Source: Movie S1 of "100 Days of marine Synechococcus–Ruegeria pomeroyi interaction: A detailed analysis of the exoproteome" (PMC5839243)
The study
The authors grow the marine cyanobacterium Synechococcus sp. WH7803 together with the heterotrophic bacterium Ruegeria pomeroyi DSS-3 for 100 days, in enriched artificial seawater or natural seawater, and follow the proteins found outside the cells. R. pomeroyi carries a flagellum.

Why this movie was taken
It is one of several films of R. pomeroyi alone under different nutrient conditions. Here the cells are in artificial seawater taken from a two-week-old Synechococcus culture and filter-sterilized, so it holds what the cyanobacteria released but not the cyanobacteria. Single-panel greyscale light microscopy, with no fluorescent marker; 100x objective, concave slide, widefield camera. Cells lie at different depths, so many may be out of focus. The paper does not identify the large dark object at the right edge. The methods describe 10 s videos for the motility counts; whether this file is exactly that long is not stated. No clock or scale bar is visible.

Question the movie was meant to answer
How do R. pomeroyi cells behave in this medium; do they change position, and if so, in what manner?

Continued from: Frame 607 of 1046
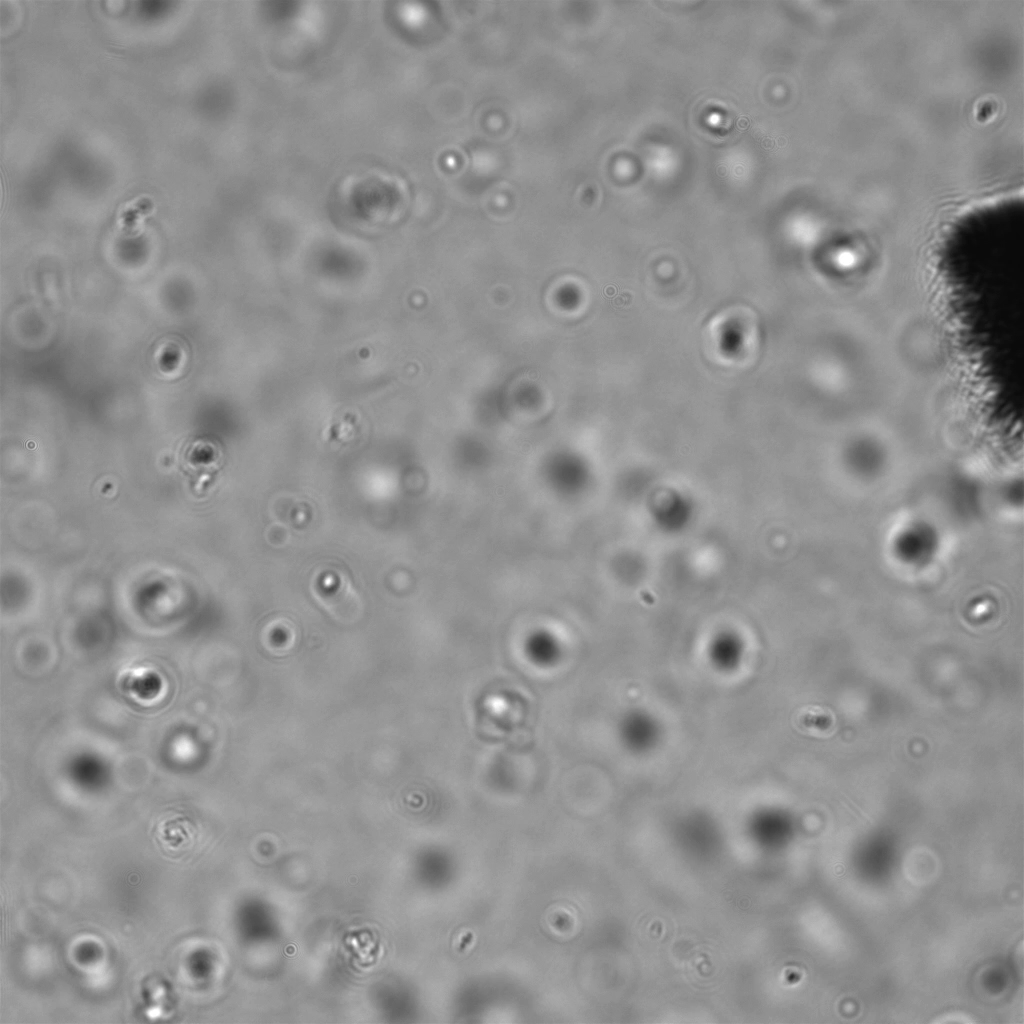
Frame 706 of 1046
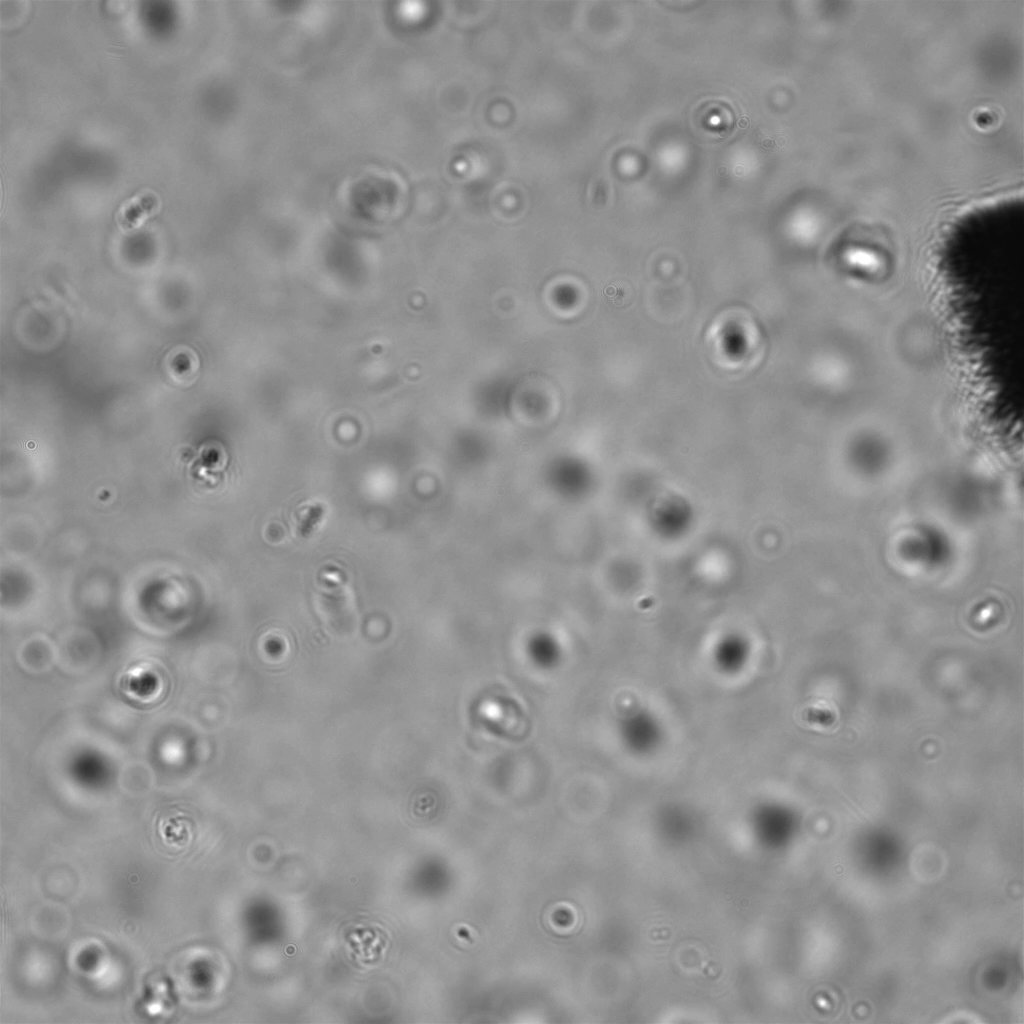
A minority of cells keep up directed travel, and one long run makes the case for propulsion strong. The elongated, two-lobed body left of centre is the traveller that entered near the top. It passes a rounded neighbour that hardly moves, and advances by nearly three of its own lengths, about 90% of a length per 30 frames, to reach a small round body that has also stayed put. These bystanders are sharp at the same time as the swimmer, so they lie near its depth and would feel any current carrying it. Its long axis ends up close to its path, though it has flipped on the way.

The slender runner near the top emerges from behind the bright cell and goes on at more than twice that pace. The small round body left of centre moves steadily away past stationary neighbours. The small body near the lower edge, the earlier diagonal swimmer, continues and passes through focus; its neighbour creeps the same way more slowly, so drift contributes a part.

The short rod near the centre passes through upright to the opposite tilt, then shortens as it turns end-on, with almost no travel, so its rotation still needs no motor. The other two-lobed body stays joined. The dark body near the unidentified mass gradually resolves into two, more likely separating from overlap than dividing.

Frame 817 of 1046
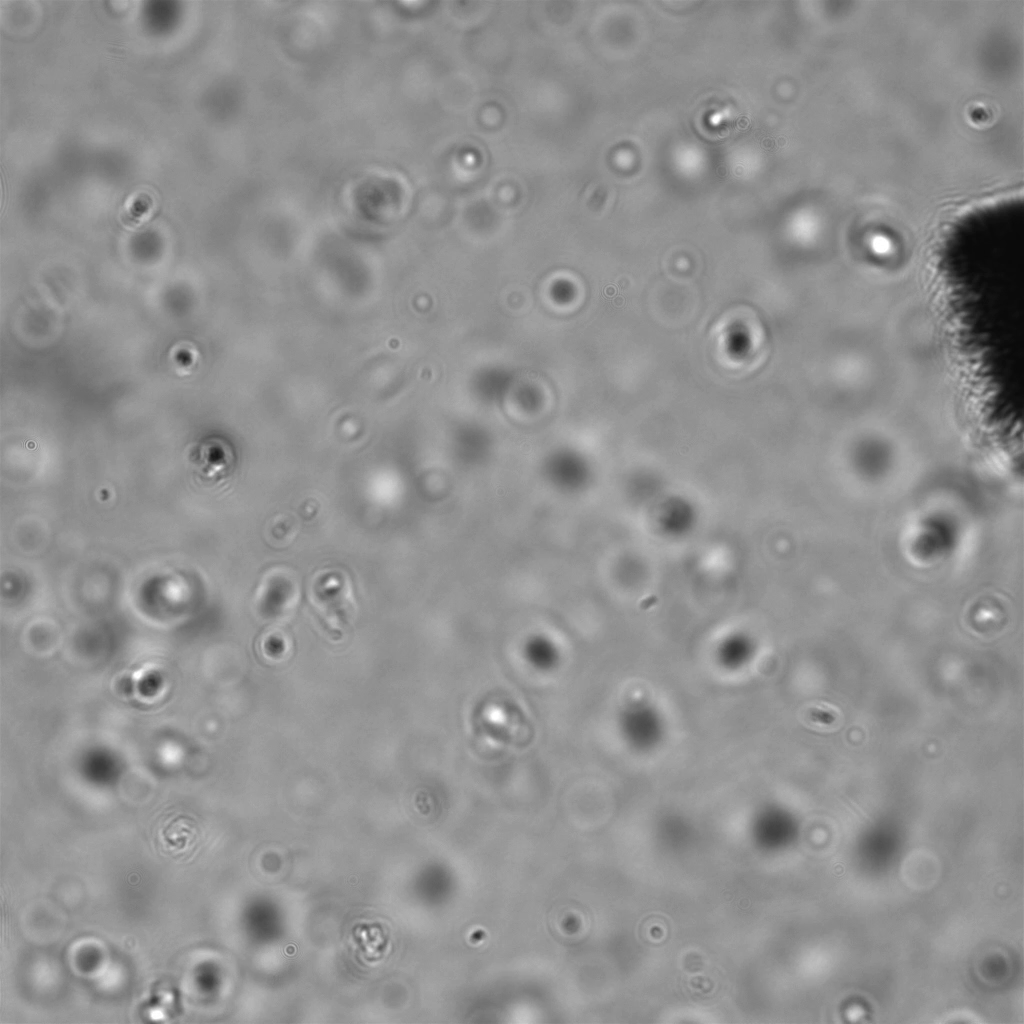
The two-lobed swimmer left of centre keeps running. It passes the small round body it had reached and advances nearly three more of its own lengths, nearly to a dark rounded cell. Both bodies hardly move, so a shared stream is unlikely. Its axis swings from tilted to upright, across its path and back again while its heading changes little, and it does so faster than the much smaller short rod turns. Thermal torque should turn the larger body more slowly, so this wobble probably comes from a body counter-rotating against its flagellum. It then blurs, having passed through the focal plane. A small body left at its starting place was probably hidden by overlap.

A second cell nearby behaves differently: the small round body that set off earlier curves steadily sideways around a bright stationary cell, so its run bends without an abrupt tumble. The slender runner leaves toward the dark mass, and the diagonal swimmer reaches the lower edge.

Most neighbours still do not travel. The short rod near the centre turns from nearly end-on to a diagonal tilt in place. Near the unidentified mass, a bright elongated body becomes round as it turns and shifts slightly, while the two bodies that had resolved overlap again, arguing against division.

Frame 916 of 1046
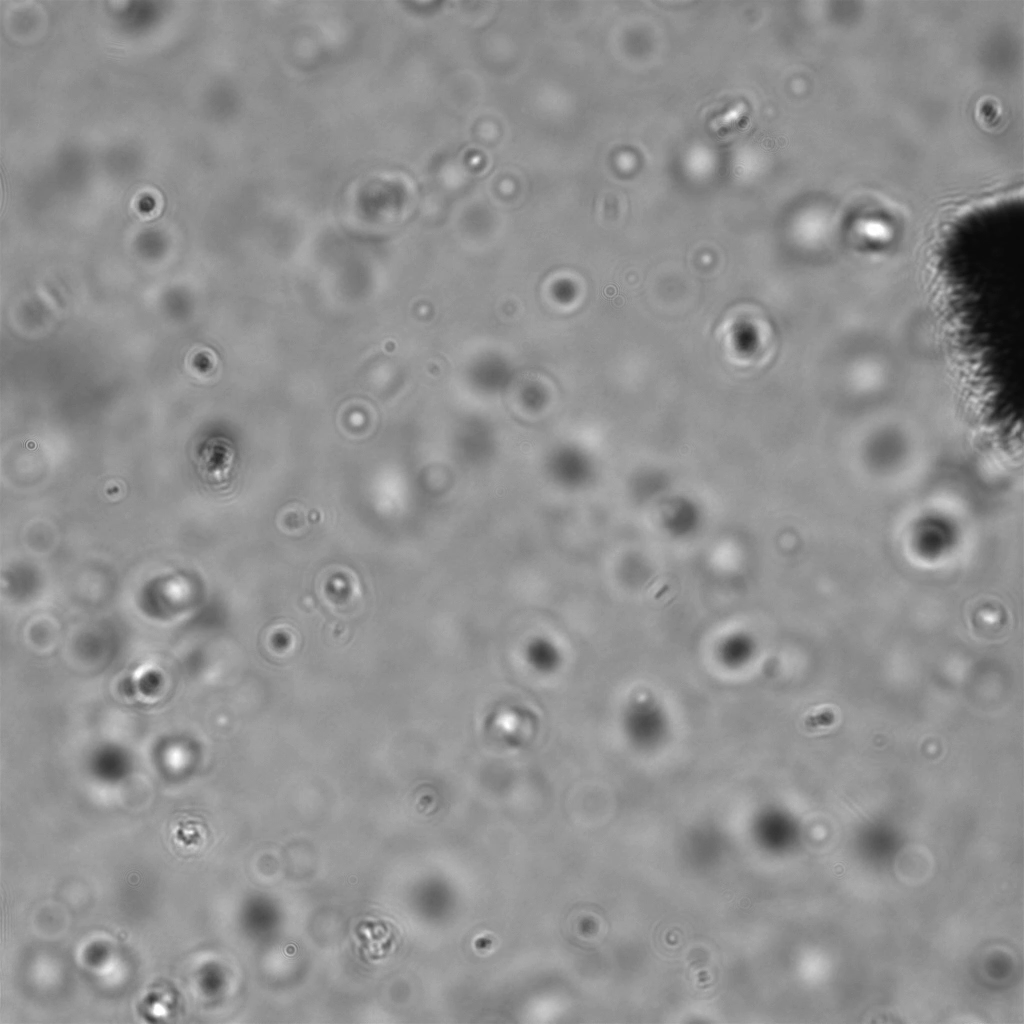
The two-lobed swimmer left of centre sustains its run, so flagellar propulsion remains its best explanation. It passes close to the dark rounded cell without attaching and moves on diagonally by more than three of its own lengths, slightly faster than before in this projection. That cell barely shifts. The swimmer looks compact, then tilted, then rounded as it fades to a diffuse blur, which fits a wobbling rod travelling away from the focal plane. Its path bends gently, with no abrupt tumble or reversal; rotational diffusion or nearby flow could steer it this way.

The small round cell nearby continues its curve, coming round from sideways to nearly the reverse of its first heading. A smooth bend of this size, made among stationary neighbours, suggests a slow swimmer turning by degrees.

Most other cells creep slightly in a shared direction, opposite to the two-lobed swimmer's sideways motion, which again argues against one uniform stream carrying it. The short rod near the centre shifts about its own length, keeping its diagonal tilt and sharpening, so I would not call it a swimmer. Near the unidentified mass, a bright rounded body becomes elongated while turning nearly in place; thermal rotation is enough to explain this.

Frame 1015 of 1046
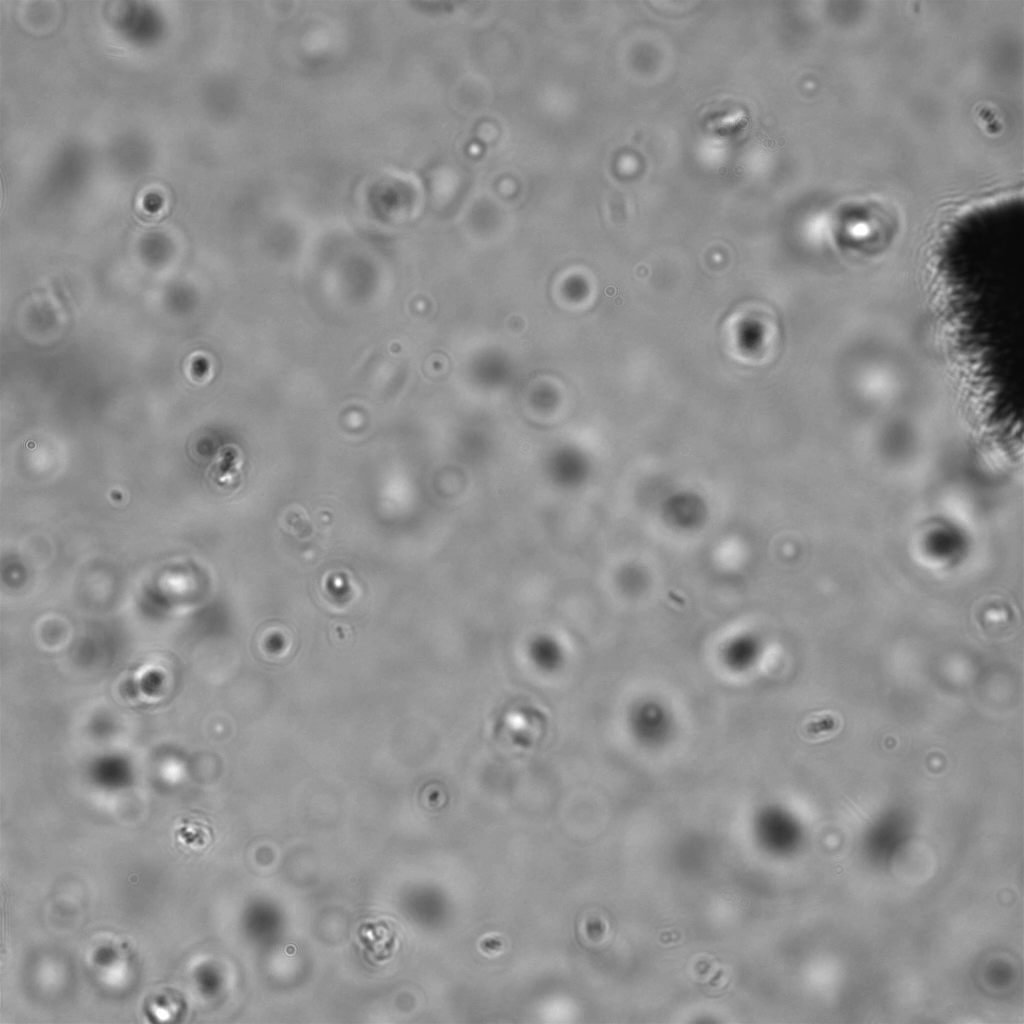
Most of the population still does not propel itself. Many cells creep the same way by less than their blurred width, as weak flow would carry them, and a few shift slightly the other way, so depths or currents differ.

The two-lobed swimmer continues. Its dark blur slides across a bright stationary cell at left, is partly hidden there, and comes out on the far side above a dark rounded cell, still on the same diagonal. It has covered more than three more of its in-focus lengths, so its run goes on well after it leaves focus. Nearby, the small round cell now heads almost opposite to its starting direction, completing a broad U-turn. Near the top, another small faint cell swims in a curve past bodies that stay put.

The short rod near the centre swings from one diagonal through horizontal to the opposite tilt, moving about its own length with the general drift. A small cell by the unidentified mass turns from compact to elongated and lobed, showing an end-on view rather than growth. A textured dark body at left resolves into a rounded cell and a lobed neighbour, probably separating from overlap. Thermal rotation explains these turns, so motility remains a minority behaviour.

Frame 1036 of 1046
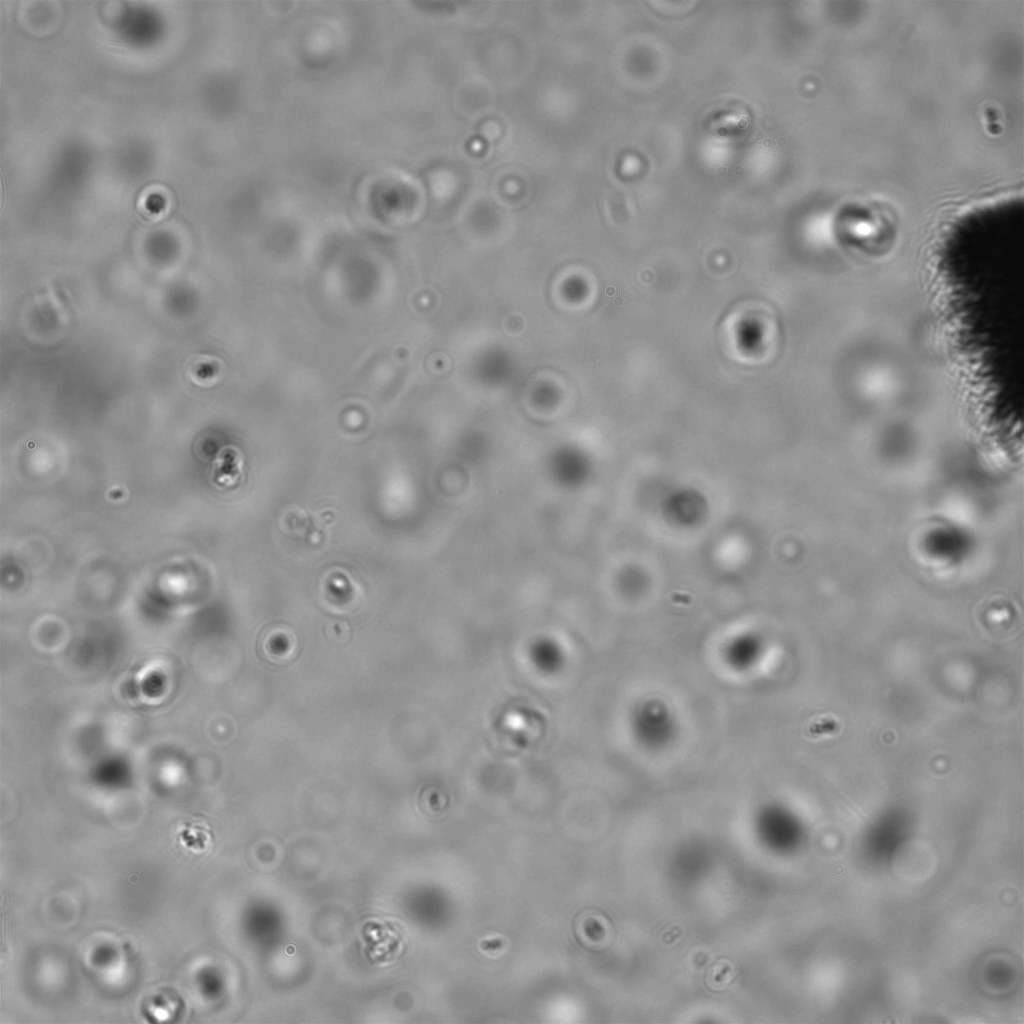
Most of the population remains passively suspended in this much shorter final interval. Many cells creep slightly in the shared direction and a few go the other way, so weak flow plus Brownian jostling still suffices.

The two-lobed swimmer is now the diffuse blur beside a dark rounded cell at left. It edges onward along its diagonal, against the shared creep, and becomes broader and fainter as it moves farther from focus. The small faint cell near the top runs into the outline of a stationary bright cell and is lost there.

Other cells mainly rotate. The short rod near the centre turns toward horizontal, a compact cell at upper left lengthens from round to sideways, and the two-lobed cell by the unidentified mass swings more upright, all with little travel. Low in the field, two overlapping bodies separate, probably by jostling.

Overall, cells in this medium mostly drift and turn, while a minority swim on separate paths, some slow and nearly straight, some several times faster and a few turning. The movie cannot show whether the others lack flagella or have idle ones.

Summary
Ruegeria pomeroyi* is a marine heterotroph suspended here in medium holding what *Synechococcus* released. A rotating flagellum could carry a cell along its own path, while thermal collisions jostle and turn every cell and flow can carry many together. Times are frame numbers, because the movie has no clock. Throughout frames 1–1036, most bodies kept roughly the same neighbours and crept in a shared direction. Beyond that drift, their spread only doubled when the interval was quadrupled, as diffusion predicts. The short rod near the centre typifies them: it turned end-on, diagonal and horizontal with little net travel. A minority behaved differently. One two-lobed cell entered at the top by about 130, crossed the focal plane around 550–750 and was still going at 1036, after some 26 of its own lengths. A rounded body swam another diagonal from 1 to about 800. Slender cells ran about three times faster than the two-lobed one at 225–337 and 550–760. A small cell turned back sharply near 80, and another made a smooth U-turn between about 580 and 1015.

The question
The cells do change position, in two manners. Most jostle, rotate and drift. A few swim: at least eight bodies took sustained paths on separate headings among neighbours that hardly moved. The two-lobed cell's displacement was about forty times what diffusion would give over the same time, and sharp cells beside its path stayed put, so neither jostling nor a current is a good explanation. In the study's film of cells with only ammonium and vitamins, where only Brownian motion was reported, the same analysis showed the same kind of jostling and drift but no such paths. If the file lasts about 10 s, the two-lobed cell made roughly three body lengths per second and the fast ones eight or more of their own, at or below the 10–20 usual for bacteria [PMC10866024]. The flagella themselves are not seen, and one film per medium cannot prove that Synechococcus products caused the swimming. Flagellar proteins do rise in R. pomeroyi grown with Synechococcus, which was read as starved cells searching for food [PMC4949626].

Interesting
First, several compact clumps, including the textured one low in the field, stay together from frame 1 to 1036 while shifting and turning. This could mean that cells adhere through surface proteins or matrix. I am fairly sure of the persistence, but not that they are bacterial. DNA and matrix stains, or adhesin mutants, would test it.

Second, two of the steadiest swimmers show two lobes when in focus, like the non-travelling two-lobed cells near the dark mass and at lower right. They may be late-dividing cells or attached pairs; if dividing, propulsion continues before separation. I am fairly sure of the lobes, unsure of their cause. Membrane staining and longer imaging would distinguish these.

Third, swimming is confined to a minority, and its speed varies about fourfold. The population may differ in flagellar assembly or motor activity. I am confident of the difference in behaviour, not of its cause. Tracking every cell in 3D, staining flagella, and comparing killed cells and a flagellum-less mutant in the same medium would test it.

